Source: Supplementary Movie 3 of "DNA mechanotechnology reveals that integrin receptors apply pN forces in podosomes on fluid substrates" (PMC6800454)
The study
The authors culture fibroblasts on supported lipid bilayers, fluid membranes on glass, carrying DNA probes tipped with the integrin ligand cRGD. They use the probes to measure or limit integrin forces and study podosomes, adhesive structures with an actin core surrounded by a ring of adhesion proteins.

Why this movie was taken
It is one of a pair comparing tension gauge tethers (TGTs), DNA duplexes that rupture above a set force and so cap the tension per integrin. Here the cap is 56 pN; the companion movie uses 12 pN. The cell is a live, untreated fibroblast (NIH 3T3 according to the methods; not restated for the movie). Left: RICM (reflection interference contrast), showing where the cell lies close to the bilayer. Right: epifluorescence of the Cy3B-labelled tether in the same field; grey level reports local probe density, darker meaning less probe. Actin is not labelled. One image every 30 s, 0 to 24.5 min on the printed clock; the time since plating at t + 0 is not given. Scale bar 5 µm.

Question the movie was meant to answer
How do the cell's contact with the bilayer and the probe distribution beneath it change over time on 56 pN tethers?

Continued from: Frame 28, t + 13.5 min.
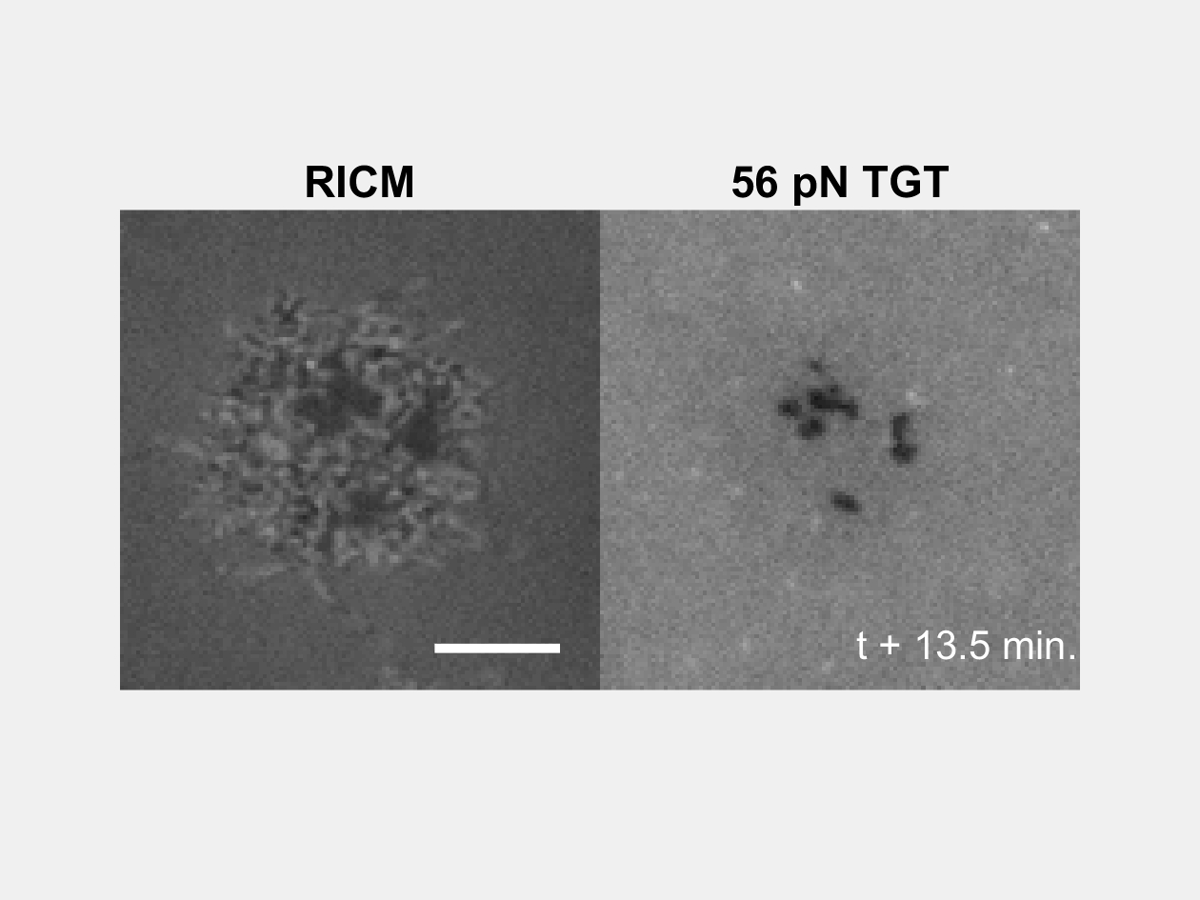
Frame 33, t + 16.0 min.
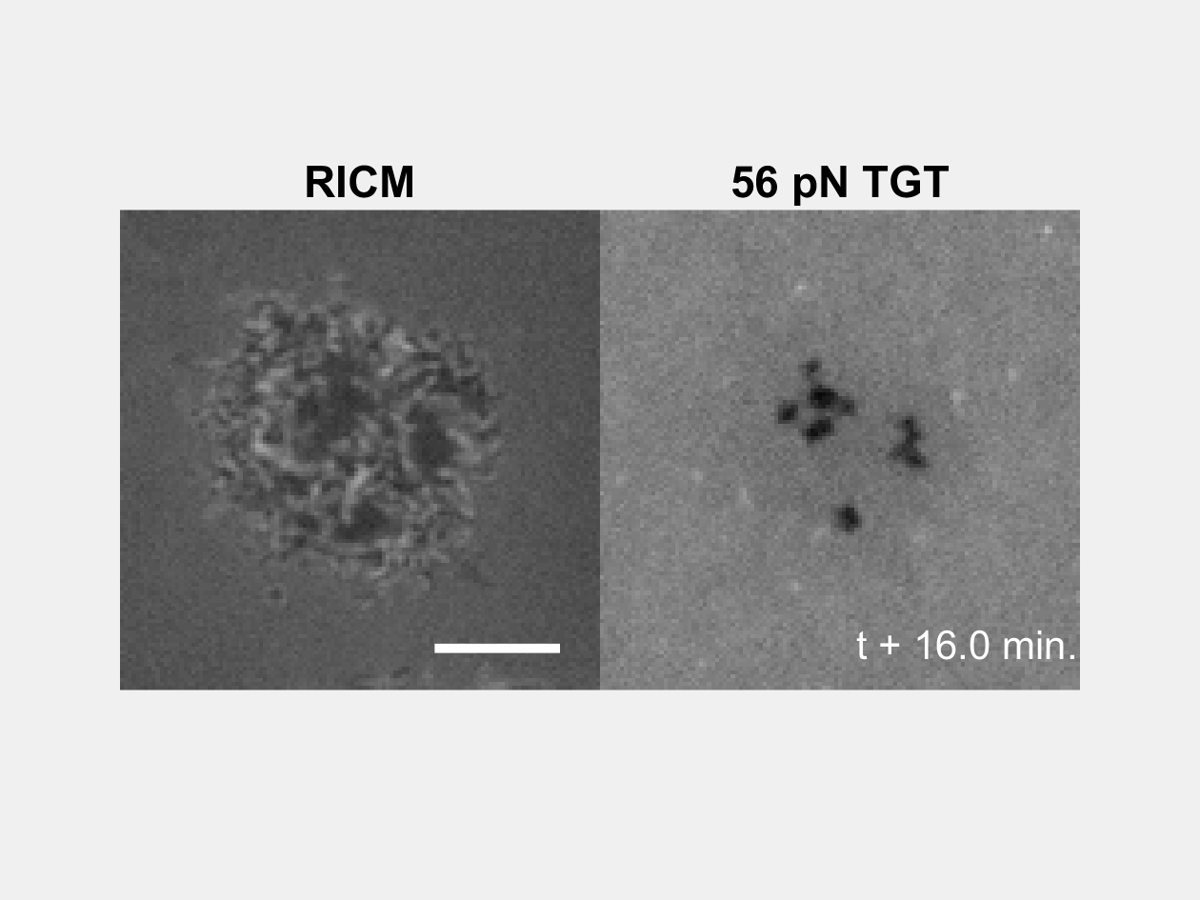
The cell is now reshaping existing depletion sites rather than founding new ones, and each is changing in its own way. The third site moves steadily about 0.5 µm further toward the cell edge, narrowing around 14.5 min and then rounding into a compact focus. Its close contact moves with it and tethers refill the bilayer behind. This second excursion strengthens the case for a mobile structure, probably a podosome core, actively excluding ligand.

The second site keeps subdividing: its lower lobe broadens and becomes forked, leaving about three joined lobes beneath a smoother, oval contact. In the original zone, the elongated central lobe condenses into a dark round focus, and the outlying streak recovers into a small spot, so its thinning did not mean disassembly.

The probe-rich patch drifts more than 1 µm away from the second site, weakening my suggestion that ring integrins held it. Long protrusions extend around 15–15.5 min, then disappear by 16.0 min, while the contact as a whole spreads by a little under a tenth.

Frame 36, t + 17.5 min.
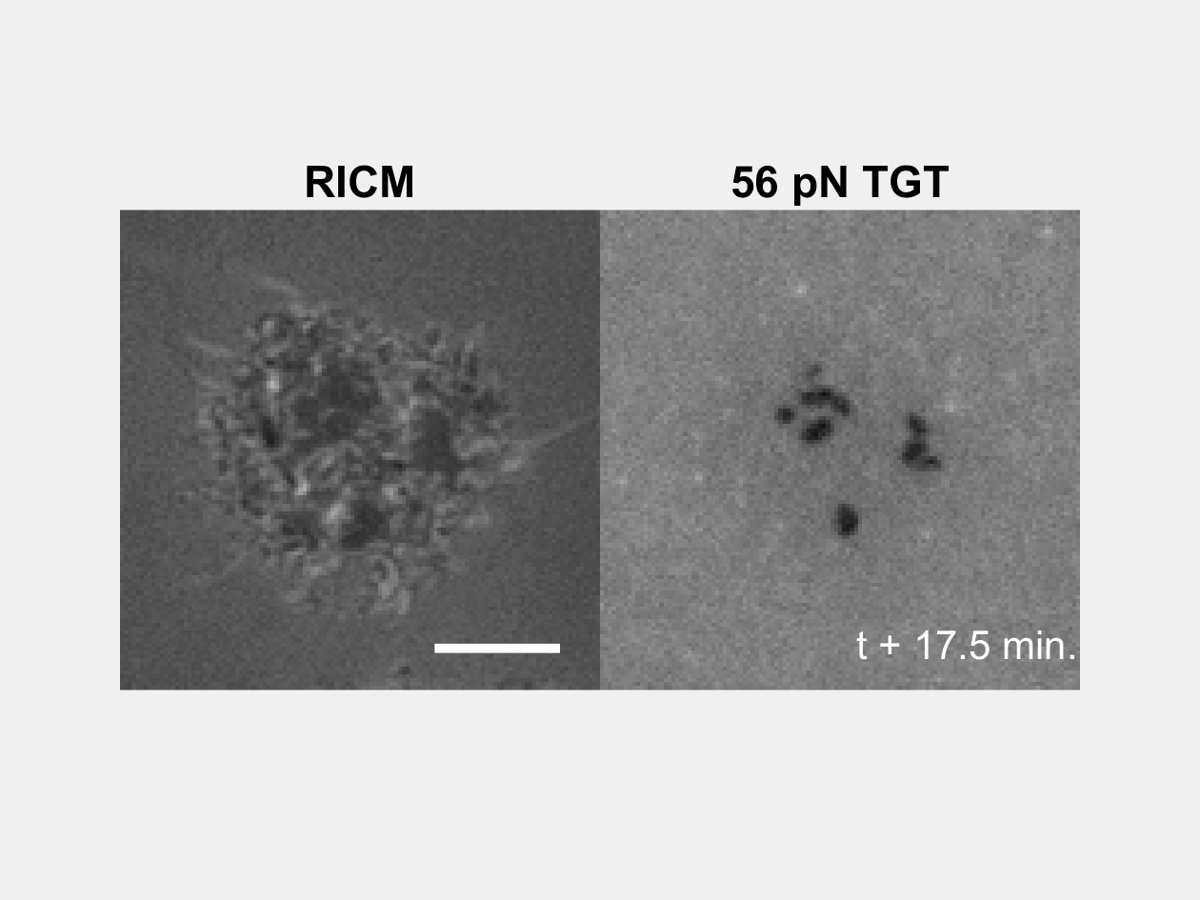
The cell is keeping all three depletion zones but redistributing exclusion within them, apparently joining foci as well as splitting them. In the original zone, the round central focus gives way to a curved band about 2 µm long by 17.0 min as its weak neighbour strengthens. By 17.5 min, tether-containing bilayer separates this band more clearly from the lower focus. The round focus was therefore a brief state, not a lasting condensation. Podosome cores could be fusing or remodelling their actin; either would let mobile tethers refill one place while excluding them from another. The outlying spot meanwhile fades, so its recovery was temporary.

The second zone now starts to move outward, its centre shifting about 0.4 µm toward the nearest cell edge between 16.5 and 17.5 min. Its upper lobe narrows while the lower one enlarges and stays forked, beneath a close contact that broadens by 17.5 min. The third site elongates slightly but almost stops moving, so its migration is intermittent. Thin protrusions, probably filopodia, extend again, one about 4 µm long, and part of the cell edge advances modestly. No clear probe-rich rings accompany these changes.

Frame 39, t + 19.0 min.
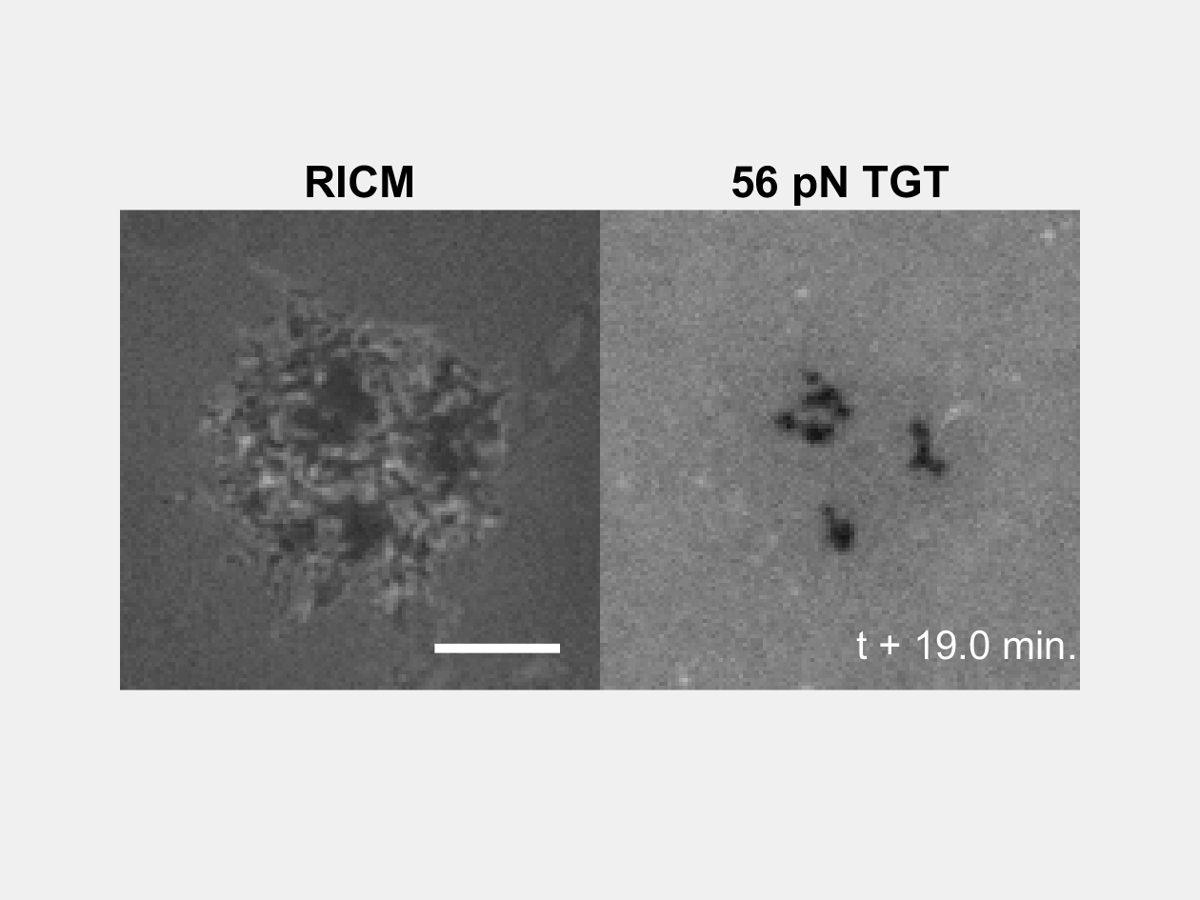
The cell is breaking its joined depletion back into separate foci, so the fusion I suggested in the original zone did not last. The curved band breaks up by 18.0 min. By 19.0 min about five small foci, some joined by weaker depletion and including the re-strengthened outlying spot, surround a patch of bilayer that still holds tethers. They stay beneath one broad close contact, as a podosome cluster might if its cores were remodelling actin independently.

The third site enlarges by more than half. It elongates by 18.0 min and is notched by 18.5 min, its main focus about 0.5 µm nearer the cell edge by 19.0 min and a small lobe left behind it. This could be a dividing core or incomplete tether return. The second site continues outward by about 0.2 µm and thins into a forked line as its close contact becomes less even. Nearby, a probe-rich punctum becomes a short streak at 19.0 min, possibly integrin-gathered ligand, but it is not a ring and is seen in only one image. The close contact beside the third site still shows no depletion. The overall footprint is nearly constant.

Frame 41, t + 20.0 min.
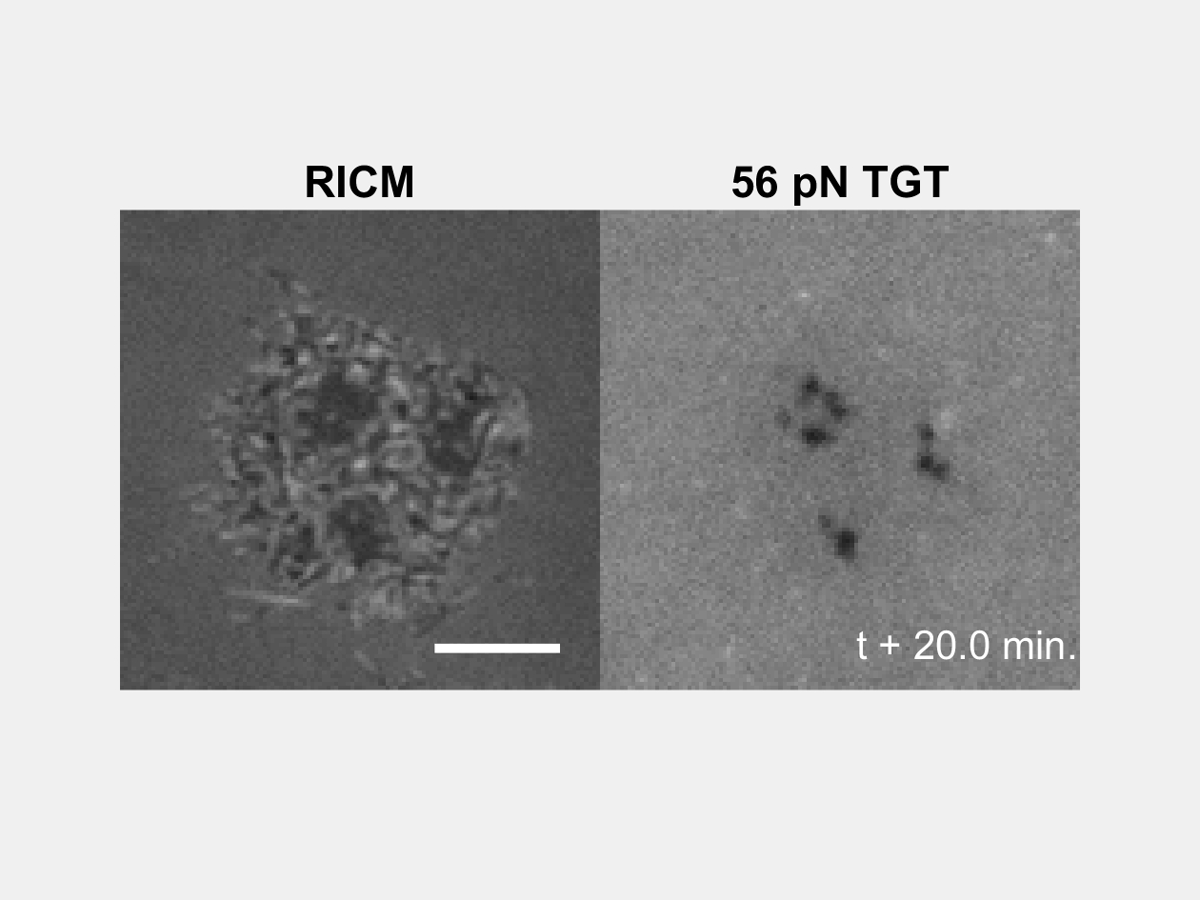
The cell is separating its joined foci while letting tethers return between them, so exclusion is becoming more local. In the original zone, the outlying spot strengthens and, with two others, makes three distinct foci around a tether-containing centre, while a fourth focus, on the side away from the second zone, drops to about half its depth. The second site's forked line breaks by 20.0 min into a small upper spot and a lower pair, still edging outward. At the third site, the main focus has almost stopped advancing and the small lobe behind it stands apart, which favours division over incomplete tether return. Podosome cores splitting or disassembling between neighbours would explain this. Total depletion falls by roughly a quarter in all three zones at once and the foci look softer, so a slight focus change may exaggerate the weakening.

The probe-rich streak beside the second site persists and rounds into a patch, making ligand held by integrins more plausible, though it forms no ring. That site's close contact becomes broader and more even as the nearby edge advances. The undepleted contact beside the third site fragments. Several filopodia-like protrusions extend at 19.5 min, and most then disappear.

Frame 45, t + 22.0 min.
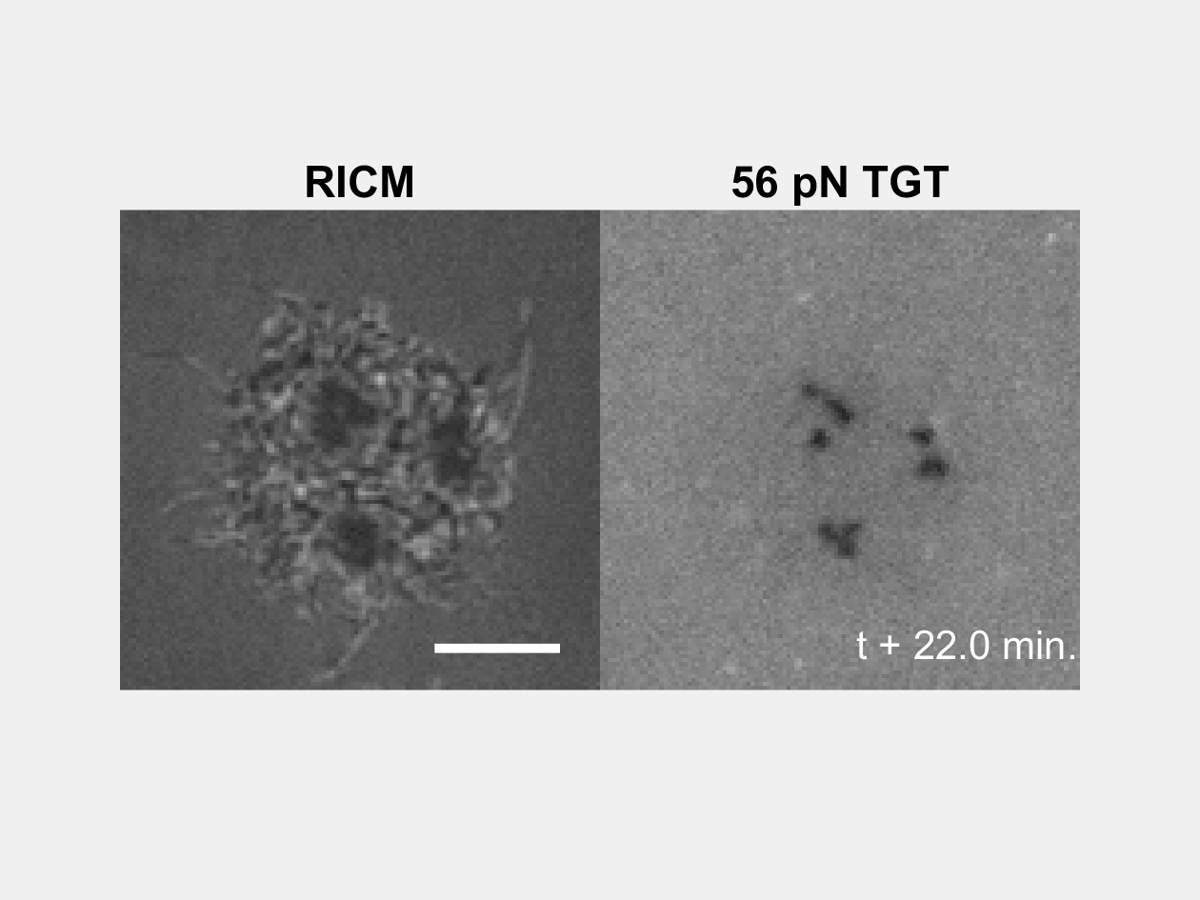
The cell is shrinking its original depletion zone while dividing exclusion at the third site and rearranging it at the second. In the original zone, the focus on the side away from the second zone fades out by about 21.5 min and the outlying spot joins its neighbour in a bar nearly 2 µm long, leaving the lower focus separate. Its depleted area falls by about 30% while the other two zones hold theirs, so this is a local loss of exclusion, probably cores disassembling, and no longer just softer focus.

The third site stays put, broadens by 21.0 min and opens into three joined lobes by 21.5 min, spanning roughly 1.5 µm. The small lobe left behind earlier strengthens and becomes one of these lobes. Its close contact meanwhile compacts and becomes more even, placing the cluster under one tightly apposed patch. At the second site the lower pair coalesces while the upper spot strengthens. Podosome cores fusing or assembling against one another could do this. The probe-rich patch there dims to about half but remains, so any integrin-held ligand is only partly released.

Protrusions, probably filopodia, lengthen again, one near the second site reaching about 5 µm, without general spreading.

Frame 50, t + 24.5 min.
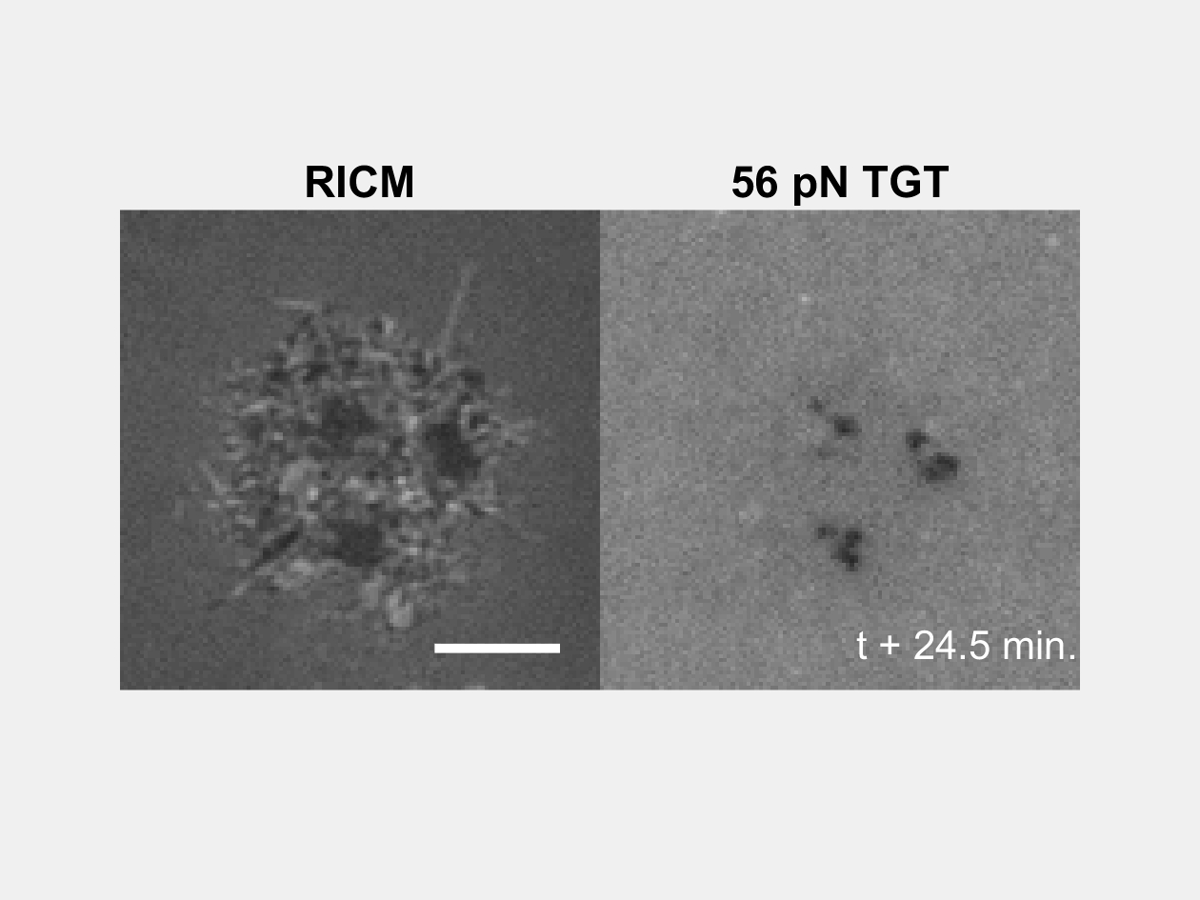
The cell is letting its original depletion zone decline while keeping the second and third, so podosome-like structures are turning over even where they have lasted longest. In the original zone, the bar separates into two foci by 22.5 min, so that merger was brief. The lower focus then fades to a trace by 24.5 min, leaving one compact focus and a weak outlying spot beneath a smaller, less even close contact; the zone's depleted area more than halves in this interval. Tethers have refilled the vacated bilayer, as expected if a core disassembled and stopped excluding them.

At the second site, the lower focus broadens to over 1 µm and nearly joins the upper spot, as its close contact enlarges and evens out, but the zone's depletion grows only slightly overall. At the third, one small focus separates while the rest form a lobed row extending slightly toward the cell edge.

A new elongated close contact appears near the edge at about 24 min without depletion, again separating proximity from exclusion. These dynamics fit podosomes on 56 pN tethers, but without labelled actin or the 12 pN comparison they cannot show how much integrin tension is required.

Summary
The fibroblast binds cRGD tethers that drift in a fluid bilayer, so sideways pulling mostly drags ligand. In other work, podosomes let such cells balance a protrusive actin core against pulling ring integrins. On other RGD bilayers, ligand is depleted under the core while the bilayer stays intact (PMC7070051). The depletion zones here are therefore probably podosome cores excluding ligand, but actin is unlabelled.

At 0 min the patchy contact held one submicron probe-poor spot, which grew to over 1 µm by 3.5 min and divided from about 6 min. Two other lasting contacts became depleted, from about 6.5 and 8 min. By 13.5 min three zones held several foci, which split, merged, moved and refilled. The original zone covered about 7 µm² at 16.5 min, formed foci around tether-containing bilayer at 19 min, then shrank to under 2 µm² by 24.5 min while the other two held.

Protrusions, probably filopodia, came and went. The contact spread gradually, from about 9 to 13 µm across, doubling its area by about 20 min and then stopping.

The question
On 56 pN tethers, the cell turns an uneven contact into three broad close contacts, each overlying clustered depletion (0, 13.5 and 24.5 min). Depletion is maintained as zones for many minutes, yet individual foci rearrange within 30–60 s and tethers refill vacated bilayer, showing continued fluidity. Close contact is insufficient: several patches never deplete, including the new elongated one at 24.5 min. Tether gathering is weak: a patch from about 2.5 min becomes a ring at 6.5 min around the second site's new focus, and a mobile patch near that site lasts to the end without encircling it.

In the companion 12 pN movie, the cell also makes a broad, uneven contact, but only submicron foci form, one lasting about 6.5 min and another appearing by 24.5 min. High tension tolerance thus goes with larger, longer-lived depletion, though this compares one cell with one cell. Neither movie separates exclusion fully from rupture or from ligand internalisation, which occurs at podosomes on RGD bilayers (PMC7070051).

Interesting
At the second and third sites, close apposition preceded depletion by minutes. At the second, ligand also clustered first and then opened into a ring. Adhesion and integrin clustering may prepare membrane for core assembly, with another signal deciding which patches proceed. I am fairly confident of the order, less of the cause. Imaging LifeAct, a core marker and RICM together, with and without Arp2/3 inhibition, would test it.

Depletion zones repeatedly stretched, notched and separated, sometimes remerging. Cores may divide, or new ones may assemble against old ones. The shape changes are clear, but the mechanism is open. Photoconverting actin in one core would show whether daughters inherit it; faster super-resolution imaging would resolve the foci.

Relative to immobile spots in the bilayer, the original zone stayed in place while the third moved outward about 2 µm after 8 min and the second by more than 1 µm, largely between 16 and 20 min. Both nearly stopped at about 20 min, when spreading also stopped. Spreading might carry podosomes, or they might advance toward the edge independently. The movement is clear, the coupling uncertain and from one cell. Tracking many cells while blocking spreading or myosin would help.

